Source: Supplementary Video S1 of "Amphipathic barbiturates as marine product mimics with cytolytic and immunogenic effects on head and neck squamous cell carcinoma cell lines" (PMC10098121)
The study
The authors made a panel of synthetic amphipathic barbiturates, called marine product mimics (MPMs), modelled on a marine natural product, and tested what they do to human head and neck squamous cell carcinoma cell lines in culture.

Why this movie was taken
It belongs to the scratch wound migration assay. HSC-3 cells, an aggressive carcinoma line described as able to migrate and invade effectively, were seeded at 100% confluence on a myogel (human tumour-derived matrix) coating. A scratch was made across each well with a 96-pin tool, the well was washed, and medium with or without compound was added. Left panel: untreated control. Right panel: 10 µM MPM-4:2. The images are greyscale, with no fluorescent marker described for this assay. Incucyte S3, 10x magnification, one image every 2 h for 24 h; a clock is printed in each panel (day, hour, minute). Each time point is repeated over many file frames, giving about 13 distinct images. No scale bar.

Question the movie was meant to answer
Does 10 µM MPM-4:2 change how HSC-3 cells move into the scratch, or how the cells look, compared with untreated cells over 24 h?

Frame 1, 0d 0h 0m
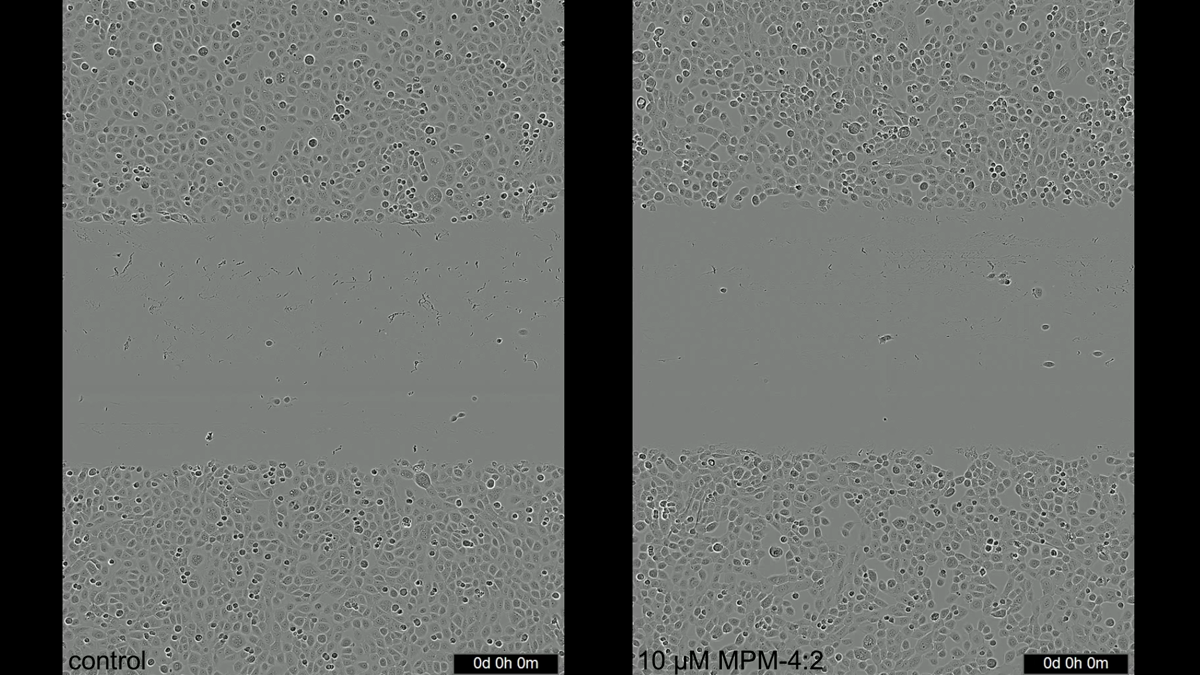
These HSC-3 carcinoma cells form a crowded epithelial sheet on myogel, held by adhesions to the matrix and to one another. In scratched epithelial sheets generally, losing neighbours on one side frees edge cells from contact inhibition. Rac- and Arp2/3-driven actin pushes out lamellipodia, integrins grip the matrix, myosin II pulls the rear forward, and follower cells are drawn along. Over 24 h, division can also help fill the space. The experiment asks whether MPM-4:2, an amphipathic molecule that might act on membranes, alters that advance or the cells themselves.

At time zero the sheets have just been cut and have not responded: both margins are nearly straight, edge cells are compact without broad lamellipodia, and the two gaps are about equally wide, so closure can be compared fairly. The gap holds only a few stranded cells and scraps, probably torn cell or matrix remnants. Behind the edge most control cells are flat and polygonal with visible nuclei; the scattered round, refractile ones could be mitotic, dying or loosely attached. The treated sheet already looks somewhat patchier, with more rounded cells and small bare areas. This could be seeding or wash variation or a very early drug effect; one frame cannot tell.

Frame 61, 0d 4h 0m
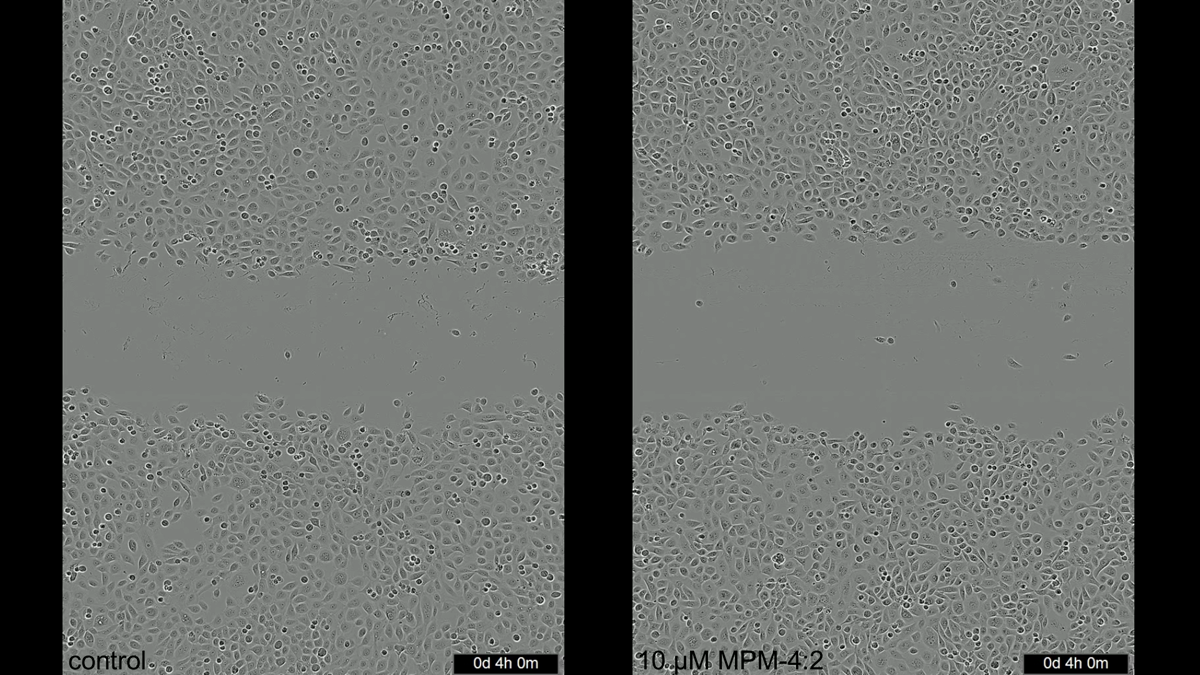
Both sheets are now migrating into the wound, and the control is ahead: its gap has narrowed by roughly 40%, against about a quarter under MPM-4:2. Both margins moved less in the first two hours than in the second, a lag that fits the time cells need to polarise and build new adhesions. Four hours is short for a cell cycle, so migration rather than division probably drives most of this.

The control's front has become ragged, with elongated or teardrop cells leading, some detached from the lower margin, and looser packing behind them; this suggests weakly coupled carcinoma cells moving semi-individually. Treated edge cells also polarise and a few break away, so MPM-4:2 slows the advance without blocking it. Weaker protrusion, altered adhesion or well-to-well variation could explain this.

The treated sheet's early patchiness has largely filled in, favouring seeding or wash variation over progressive toxicity, and several stranded cells in its gap have flattened or become spindle-shaped, so they can still attach.

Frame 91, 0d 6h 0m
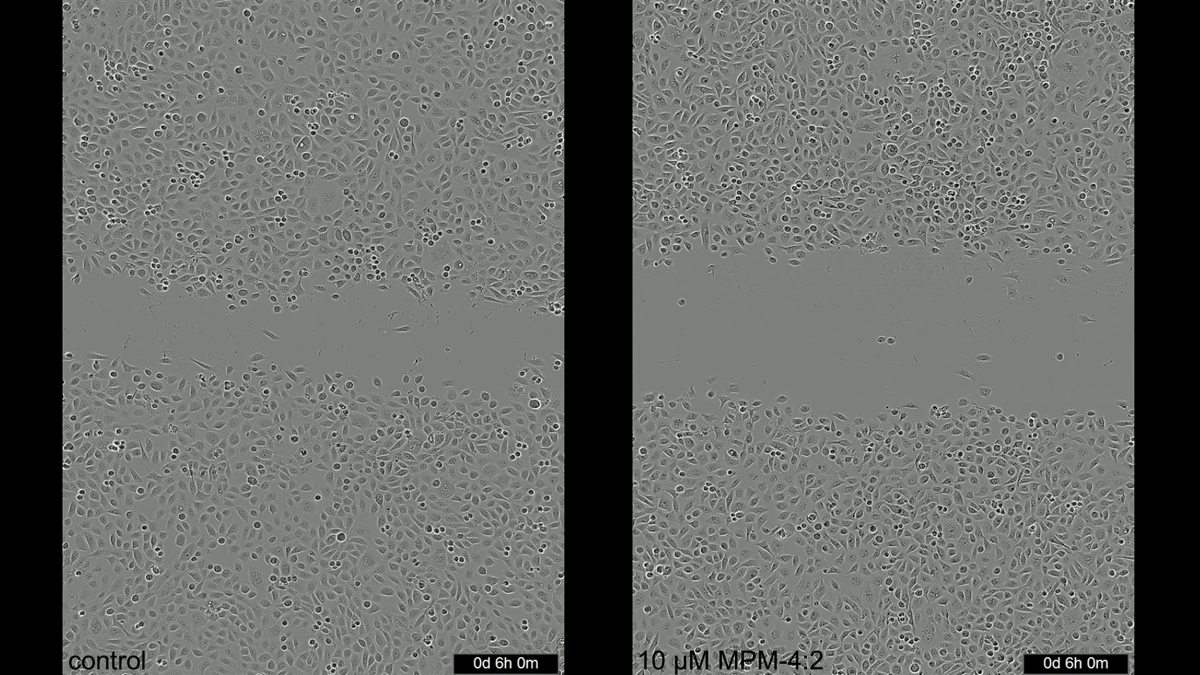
Both sheets keep closing the wound, and the gap between them is widening: the control wound has lost roughly two thirds of its starting width, the MPM-4:2 wound about 40%, close to where the control stood two hours ago. The treated front advanced at a little over half the control's pace in this interval, so its deficit is not just a delayed start. A lower migration speed is the simpler reading, perhaps from weaker protrusion or slower adhesion turnover; neither is visible at this magnification.

Control cells still lead as loose individuals, many separated from the lower margin. The upper front has reached the scraps in its path, which are now bunched against edge cells, probably pushed or gathered by them. Two spindle cells now lie in the gap, perhaps the earlier rounder stranded cells after spreading.

Under MPM-4:2, several isolated cells are elongated, while a rounded pair remains almost in place. Both sheets stay dense without widespread detachment, so killing seems an unlikely cause of the slowing so far.

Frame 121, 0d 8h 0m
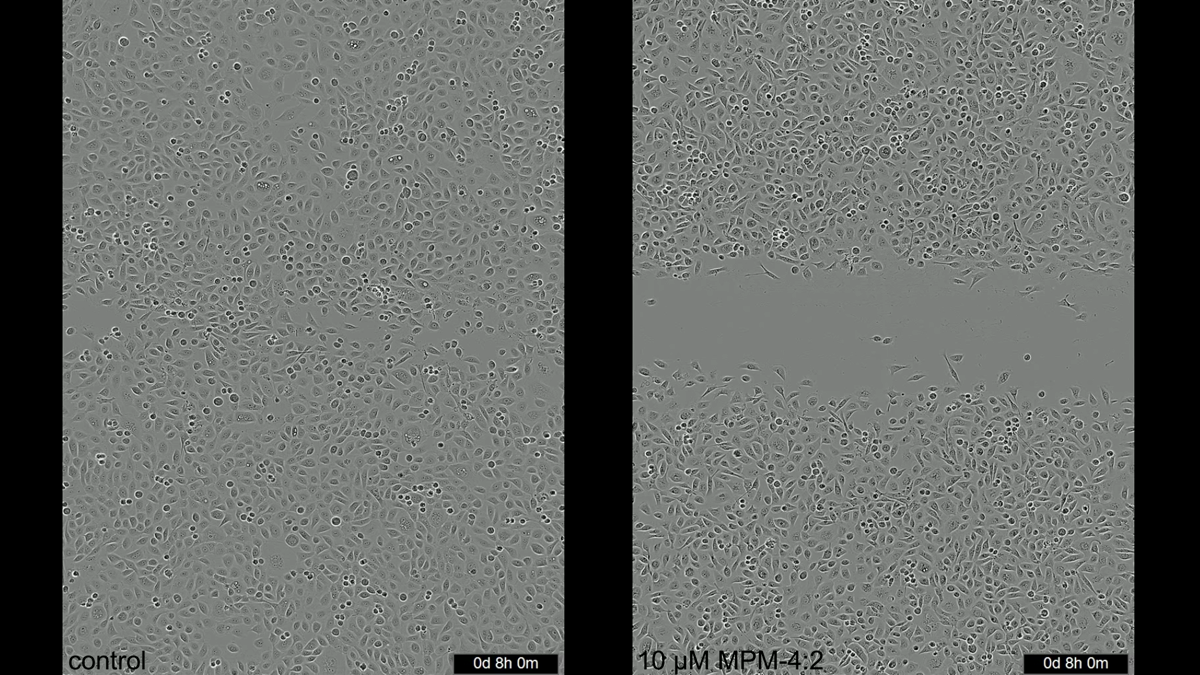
The control fronts have now met along much of the wound, while the MPM-4:2 wound is still open from side to side at a little over 40% of its starting width. In the control, cells from both sides mingle in the former gap, leaving sparse pockets that loose cells are entering. The new strip is uneven, with spindle cells lying along the seam, so this is contact and interdigitation, not yet a rebuilt sheet. Two hours is too short for division to supply so many cells. Thinner areas in the upper sheet fit cells spreading and moving forward, although a small shift of the imaged field could also change the local view.

Under MPM-4:2, both margins advance by similar amounts, at the same steady rate as in the previous two hours. More cells have broken away ahead of the lower margin, many of them elongated. The treated cells can still polarise and detach, but the fronts gain ground slowly. Both sheets remain dense, so impaired motility still explains the delay better than widespread death.

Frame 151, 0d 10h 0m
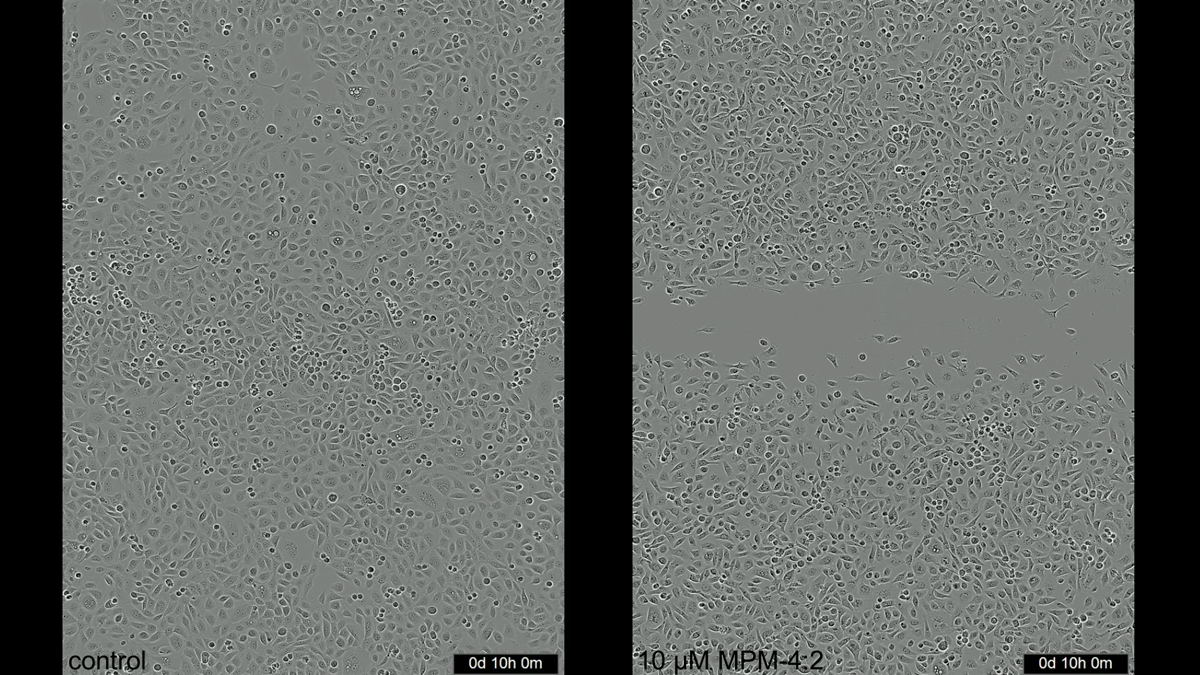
The control wound has closed: its two populations now form a continuous layer and the open pockets along the seam are gone. Cells there are packed more tightly than in the sheet behind, with many small rounded, refractile cells in clusters. Converging cells probably kept pushing in after contact, so the seam became crowded before contact inhibition slowed them. The rounded cells could be squeezed upward, dividing, dying, or loosely attached cells swept together by the two fronts; phase-type contrast alone cannot separate these.

Under MPM-4:2 both margins still advance, leaving roughly 30% of the starting gap, about what the control had at six hours. Spread and teardrop cells lead the lower margin, with looser packing behind them, much as the control looked then. The same semi-individual migration therefore appears to run at a reduced rate. Cell shape is also diverging away from the wound: throughout the treated sheet, which began as a cobblestone of touching cells, many cells are now slender, high in contrast and set apart, whereas control cells stay flat and broad. This suggests thicker, less spread cells with fewer contacts. The sheet stays crowded, giving no sign of widespread killing.

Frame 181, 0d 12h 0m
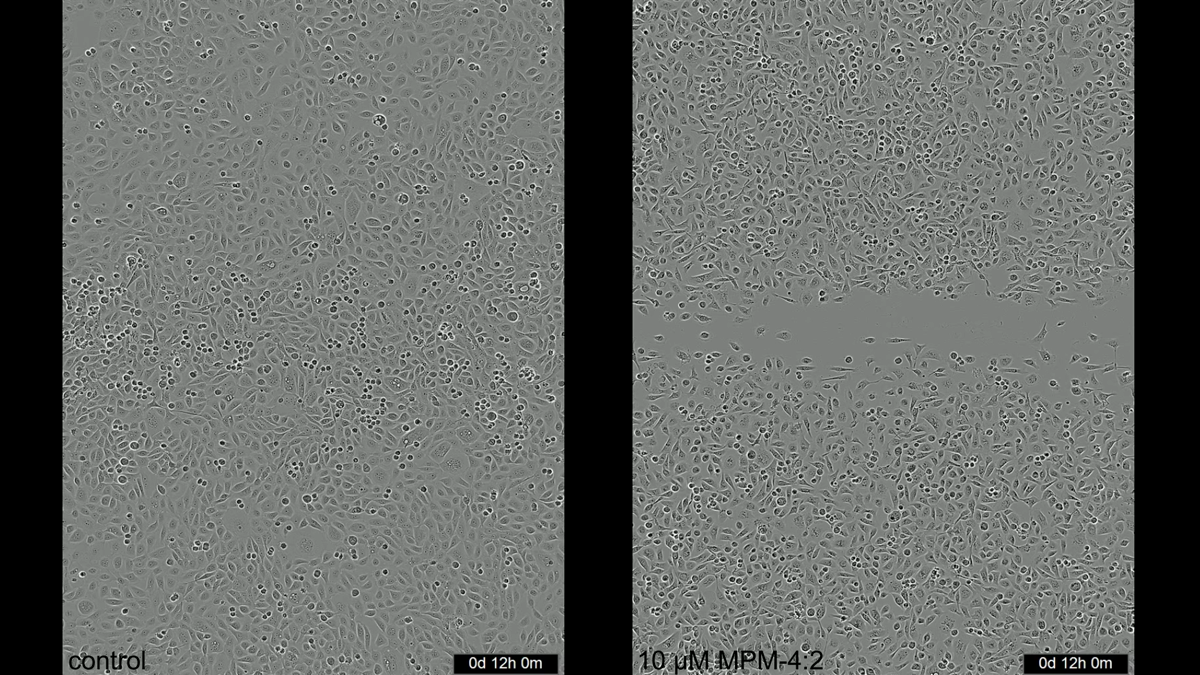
The control monolayer is now rearranging rather than closing a wound. Its flat cells remain continuous, and some near the old seam have become slender and aligned along it, probably because crowded cells slide past one another once forward movement is blocked. Rounded, refractile cells have become more numerous and still sit in clusters, now spread over a broader band. Mitotic rounding usually lasts only an hour or so, so division alone is an unlikely explanation for so many; loosely attached or extruded cells fit better, though some may be dividing or dying.

Under MPM-4:2, both fronts keep advancing, leaving about a fifth of the starting gap, a width the control passed between six and eight hours. The fronts closed about a tenth of the starting width in this interval, less than the 15% or so per two hours they managed earlier, so closure is slackening but not stalling. Scattered cells nearly bridge one end, while spindle cells lead elsewhere. Many treated cells look narrower than control cells, perhaps reflecting weaker spreading, although focus or density could contribute. The sheets stay dense.

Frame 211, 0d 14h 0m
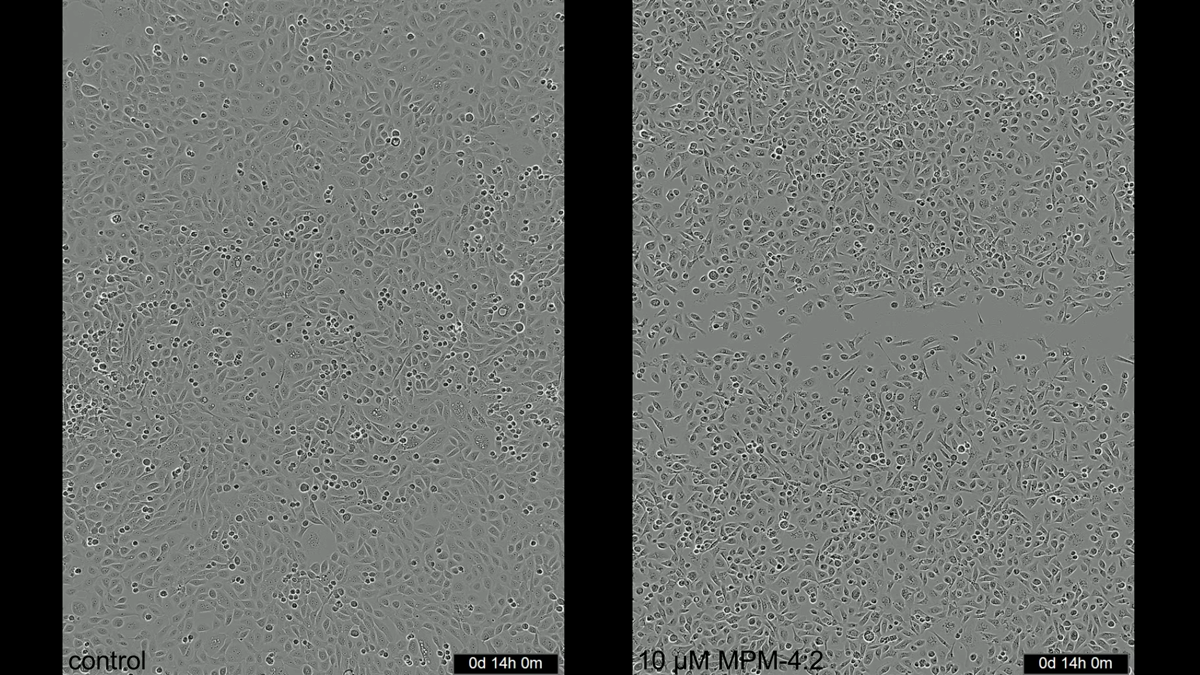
The MPM-4:2-treated fronts are starting to meet: at one end of the wound, cells from both sides now mingle in a loose bridge, while the rest remains open, mostly at about an eighth of the starting width. The control passed through this stage between six and eight hours, so treated cells are still closing the wound by the same route in roughly twice the time. Separate teardrop and spindle cells make the first crossings, again suggesting weakly coupled, semi-individual migration. Behind the bridge, the upper treated sheet has slightly looser packing, as expected if cells moving forward are not replaced equally fast; a small field shift may add to this. There is still no sign of mass detachment.

The control layer stays continuous. Its rounded, refractile cells are now less concentrated at the old seam and scattered more widely, which fits loosely attached cells carried over a moving monolayer, although some may be dividing or dying.

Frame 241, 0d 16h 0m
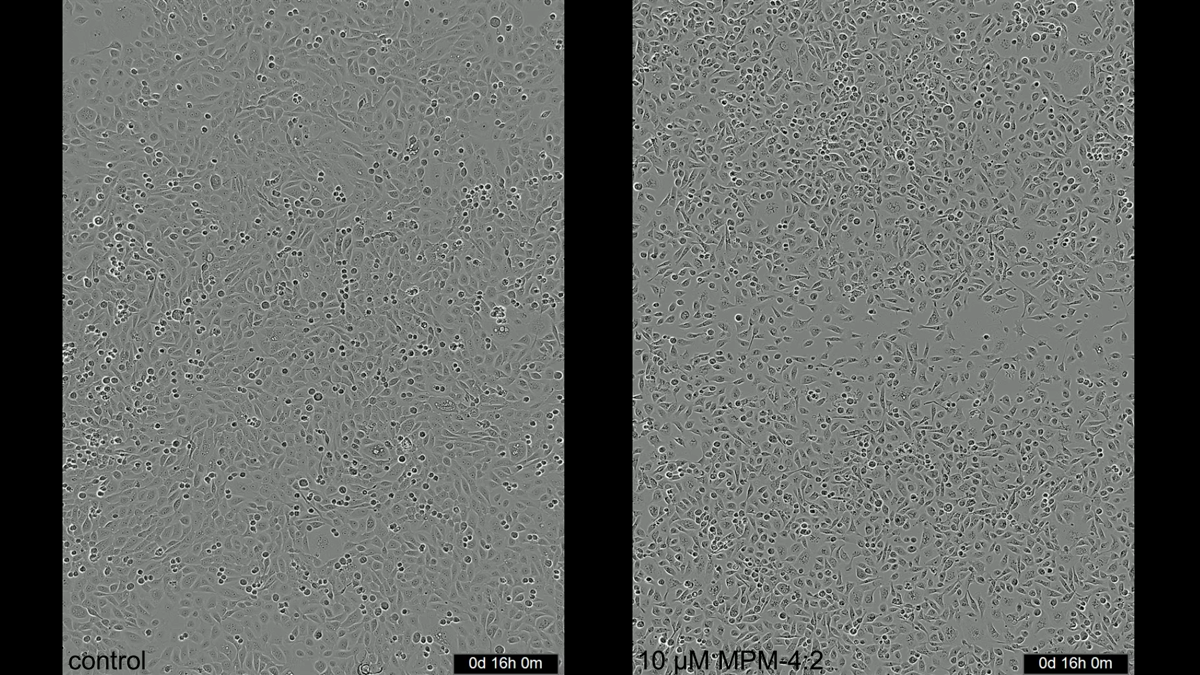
The MPM-4:2-treated sheets have now joined along most of the wound, leaving one irregular open pocket near the end opposite the first bridge. Spindle, teardrop and small polygonal cells from both sides share the seam, but bare matrix still separates many of them, so this is contact and mixing, not yet a continuous layer. The control looked like this at about eight hours, which keeps treated closure at roughly half the control's pace. Compound-treated cells therefore keep polarising and crawling, with no sign of progressive arrest or mass detachment. Division could by now contribute some cells, but elongated cells entering the gap still point mainly to migration.

The control layer remains continuous and its flat cells change little. One very large, spread cell stays almost in place while rounded cells around it are rearranged, supporting the idea that many of these are loosely attached above the monolayer. At two-hour sampling, individual ones cannot be followed, and some pairs may be recent daughters.

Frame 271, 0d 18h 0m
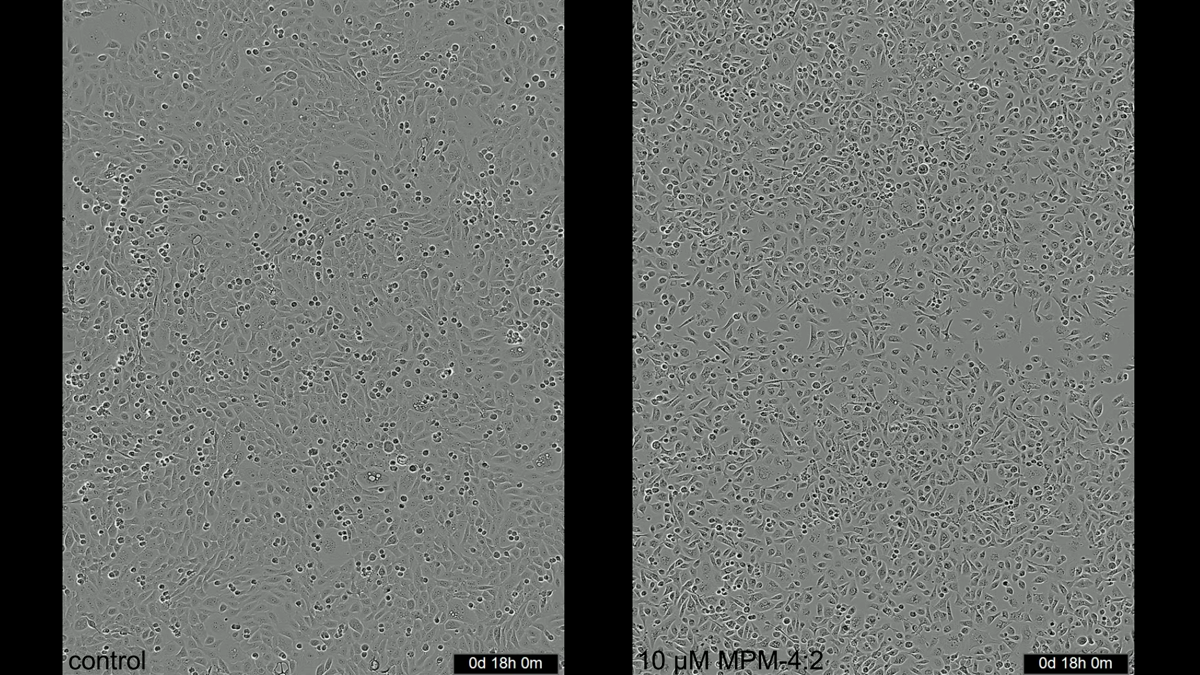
The MPM-4:2-treated cells are filling the seam where the fronts already touch, but the last pocket is closing slowly. Along most of the old wound, spindle and polygonal cells now occupy strips that were bare matrix two hours ago. At the remaining open end, a few separate small cells lie in the gap and its borders have moved little. The control went from first contact to a continuous layer in about two hours, and this stage is taking treated cells longer. Fewer cells reaching that end, weaker speed or a locally wider gap could each explain it. The sheet shows no mass detachment.

The control monolayer stays confluent, yet its cells still move: a flat, vacuolated cell has shifted by roughly a cell width while a very large spread cell nearby has hardly moved. Because neighbours moved by different amounts, this is sliding within the sheet rather than a field shift. Rounded, refractile cells remain abundant in pairs and small clusters, so they are a persistent population, though some pairs could be new daughters.

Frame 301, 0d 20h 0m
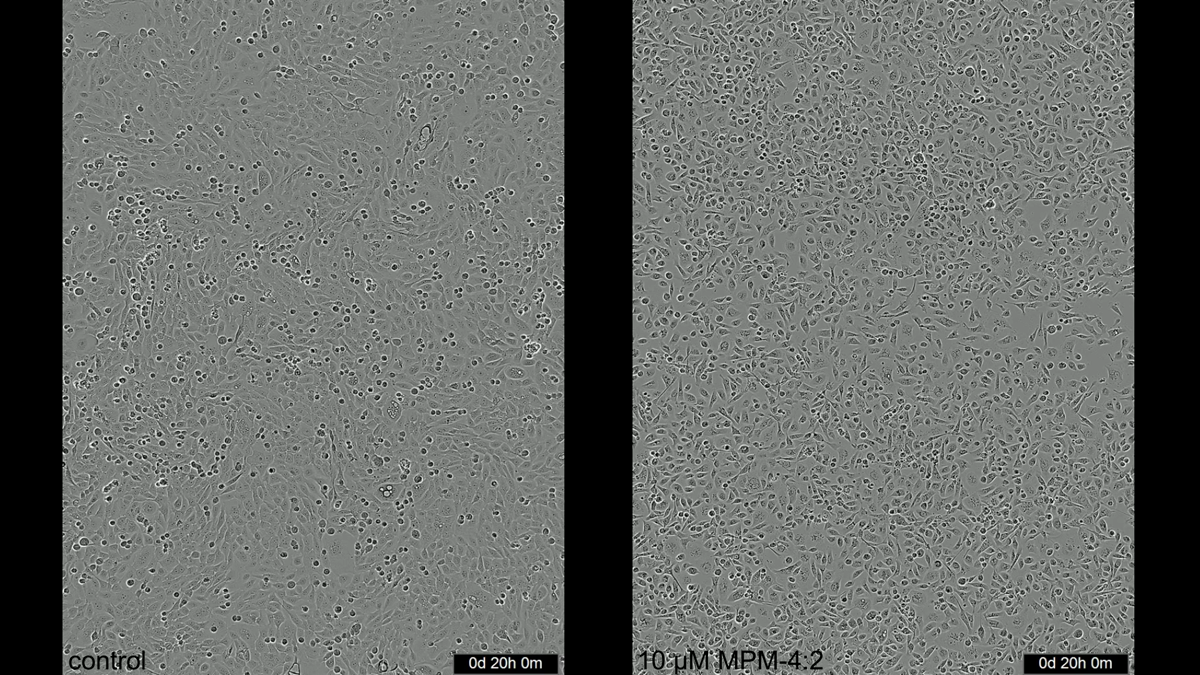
The MPM-4:2-treated cells are now invading their last open pocket: spindle and small polygonal cells lie across its inner part, while patches of bare matrix are still open at its outermost end. Closure there was slow rather than arrested, so the cells still have working crawling machinery at 20 h, although the control formed a continuous layer by 10 h. The new cover is a loose scatter, and bare matrix has also opened in the upper sheet behind this end, suggesting that cells moved forward faster than followers or divisions replaced them. The sheet remains largely attached, with no widespread rounding to suggest killing.

The control monolayer stays confluent but keeps rearranging. Slender cells form aligned bundles, probably as crowded neighbours slide along one another, and a recognisable vacuolated cell has drifted again. Rounded cells persist in altered groupings. Some lobed, granular clusters among them could be blebbing, dying cells, but this needs a death marker.

